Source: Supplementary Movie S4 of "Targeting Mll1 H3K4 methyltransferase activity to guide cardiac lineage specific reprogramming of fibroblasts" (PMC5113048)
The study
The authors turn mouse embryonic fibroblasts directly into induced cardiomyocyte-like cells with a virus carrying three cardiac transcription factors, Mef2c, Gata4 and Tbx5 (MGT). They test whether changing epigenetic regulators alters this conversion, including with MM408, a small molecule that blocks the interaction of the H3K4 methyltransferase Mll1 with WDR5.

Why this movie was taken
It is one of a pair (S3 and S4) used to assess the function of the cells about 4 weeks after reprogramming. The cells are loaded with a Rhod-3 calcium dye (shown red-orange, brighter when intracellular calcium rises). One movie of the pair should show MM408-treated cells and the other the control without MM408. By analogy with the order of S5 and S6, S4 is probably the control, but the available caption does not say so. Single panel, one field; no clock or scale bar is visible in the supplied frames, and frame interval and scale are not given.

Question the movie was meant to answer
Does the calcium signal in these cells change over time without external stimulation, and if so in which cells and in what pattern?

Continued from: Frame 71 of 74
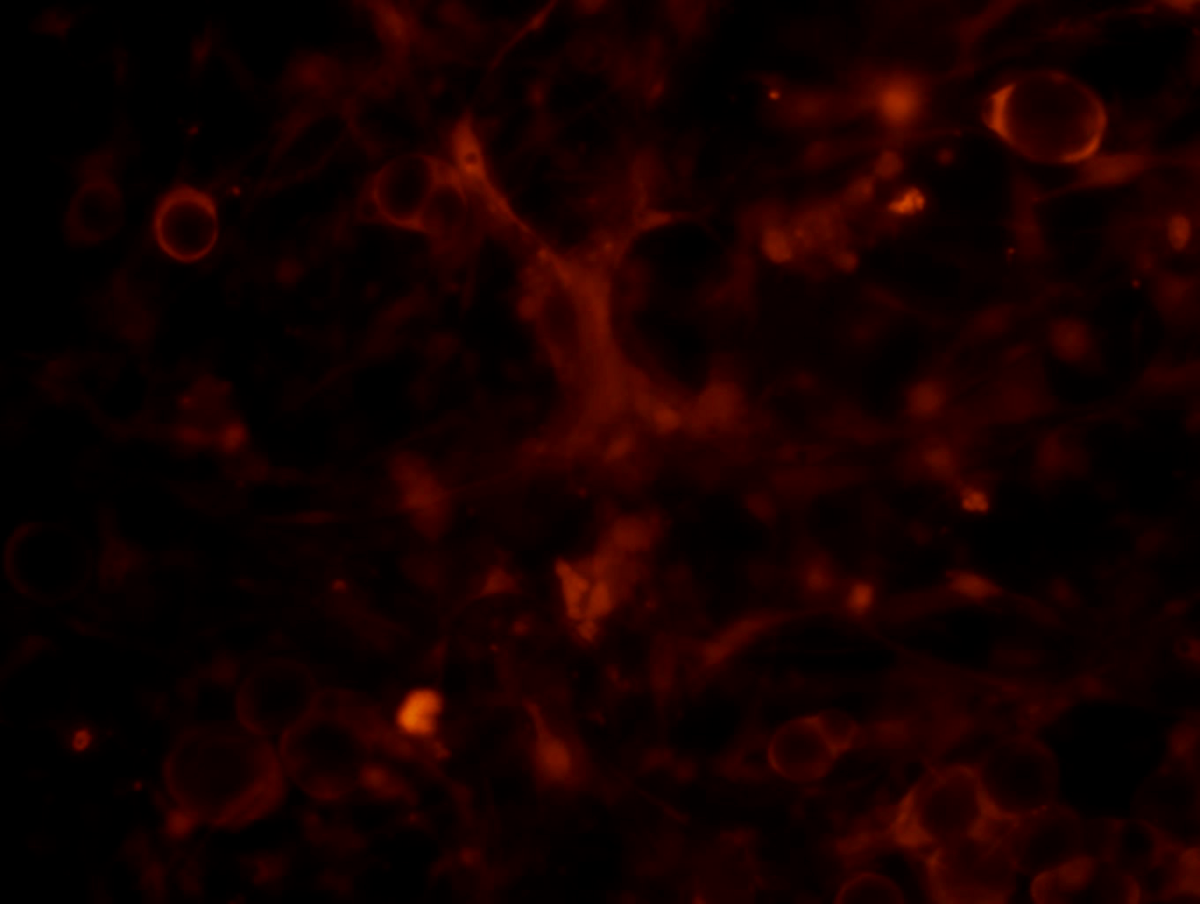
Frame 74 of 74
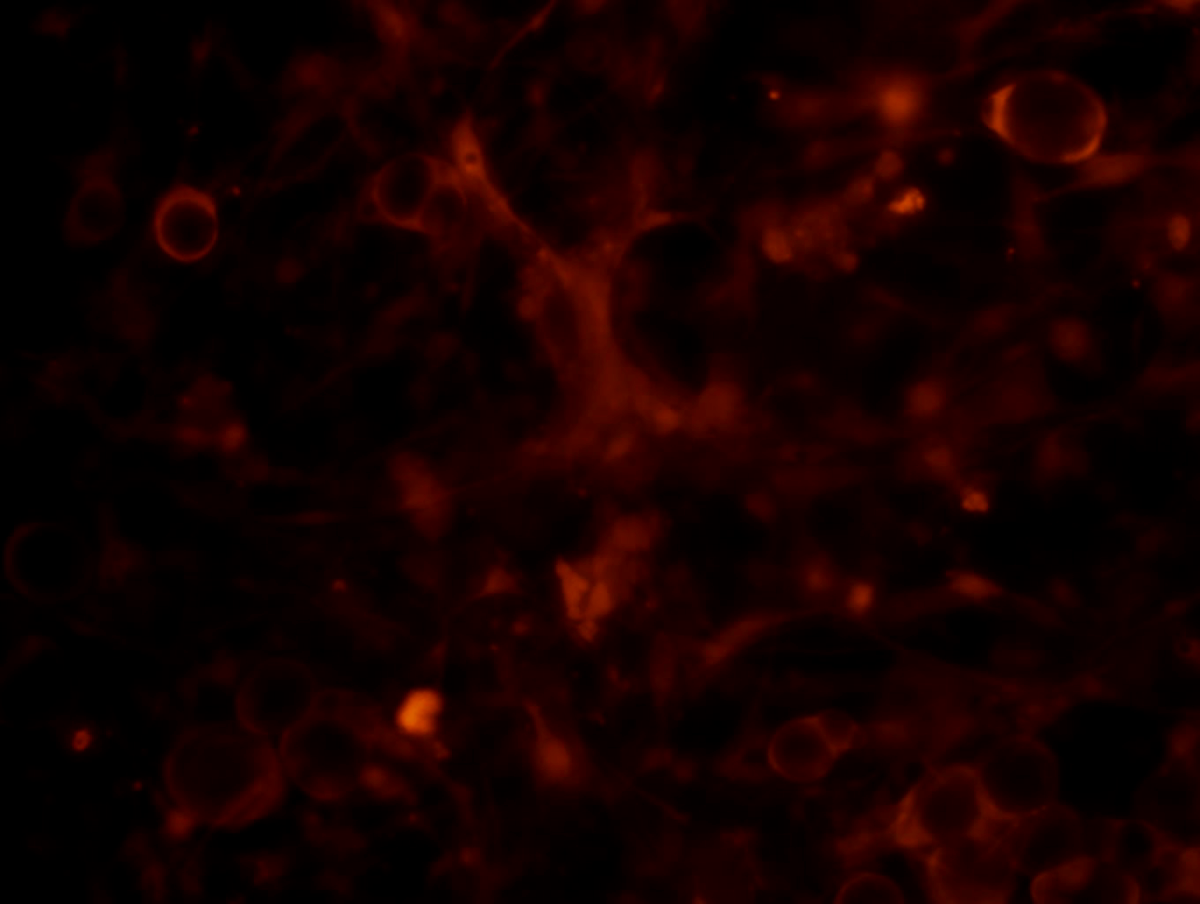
The culture is almost at resting calcium as the movie ends. After the flank event at frame 71, only the core patch of the branched cell's trunk flickers once more, by about 14% at frame 73. The angular group remains steady on both sides of its seam. Its lobe has now been silent since about frame 55, about as long as its earlier gap between 26 and 44. That fits irregular release, though so short an interval cannot show whether firing has stopped.

Over the whole movie, calcium does change without any stimulation seen in the frames: in the angular group, in patches of the branched cell and the small cells or lobes at its foot, in a dim cell near the rimmed profiles, and along three thin processes. These sites mostly release and re-sequester calcium independently, with little sign of gap-junction coupling. Incomplete cardiac conversion could produce this, but so could unconverted cells, since cultured myofibroblasts also show periodic calcium oscillations (PMC3653915). Without a cardiac marker or a frame interval, cell identity cannot be judged here.

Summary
This mixed culture, about four weeks after Mef2c, Gata4 and Tbx5 delivery, shows sparse, local calcium activity on a largely quiet background. In cardiomyocytes, calcium entry triggers store release, then SERCA and the sodium-calcium exchanger clear it; here Rhod-3 shows the rises and falls but not the channels responsible. In the angular group, one lobe is bright at frame 1, partly recovers at 4 and flares near 18, 26, 44 and 55; the lower tip fires at 11 to 16 and 50 to 58. Small cells or lobes at the branched cell's foot fire at 4, 7, 23 and 29 to 36. The branched cell never fires as a whole, but a patch in its trunk flickers by roughly 10 to 25% about a dozen times, up to frame 73, and its flank and foot fire too. A dim cell near the rimmed profiles and three thin processes also fire. After frame 60 only the branched cell's patches remain active. Sharp boundaries and scattered timing suggest weakly coupled cells or local release sites.

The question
The movie answers this partly. Calcium does change, with no stimulation visible in the frames, in about ten small sites covering roughly 6% of the dye-bearing area. The pattern is local and uncoordinated: most cells show no transient, and no synchronous wave crosses the field. The lobe's flares, about 8, 18 and 11 frames apart, argue against steady pacemaking. The trunk patch fires mostly every four to six frames, but its transients are as short as the sampling, so its true rate may be hidden. The companion movie S3 is far more active: by the same criterion about a quarter of its dye-bearing area fires, with activity in every frame. That difference would fit S4 being the control, but it is one field each, S3 is brighter, and the available captions do not say which was treated. Rate, cell identity and any MM408 effect therefore remain unresolved.

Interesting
First, the angular group's lobe and tip fire at different times across a sharp seam, and the lobe's flares shrink from about a doubling at frame 18 to about a third at 55. Separate, poorly coupled cells with incompletely refilled stores are likely (moderate confidence for the separation, low for the stores). Membrane and connexin-43 staining, dye transfer, caffeine-evoked release and faster imaging would test this.

Second, some transients travel. The dim cell lights at its edge one frame before its body on all three main firings (frames 5, 13, 50), and transients run along thin processes from 26 to 27 and 35 to 36. Regenerative store release from a fixed site is likely (moderate confidence). Blocking IP3 or ryanodine receptors, and separately L-type channels, would tell this apart from cardiac-type triggering; nifedipine lowers transient frequency in beating induced cardiomyocytes (PMC4579788).

Third, slow changes run in opposite directions: most dim cells brighten, with the branched cell's upper arm nearly doubling, while the tapered cell loses about 30% and the very bright compact body about 20%. The compact body's fading slows with time, as bleaching would, but the tapered cell's speeds up, which suggests falling calcium or dye leak (low confidence). A ratiometric dye would decide.

Fourth, many large round profiles carry dye only in a thin rim and show no clear transient, drifting slowly like the rest of the field. They could be fat-storing cells or vacuolated, stressed cells (low confidence). Lipid staining with perilipin, alongside cardiac troponin and a viability dye, would distinguish these.

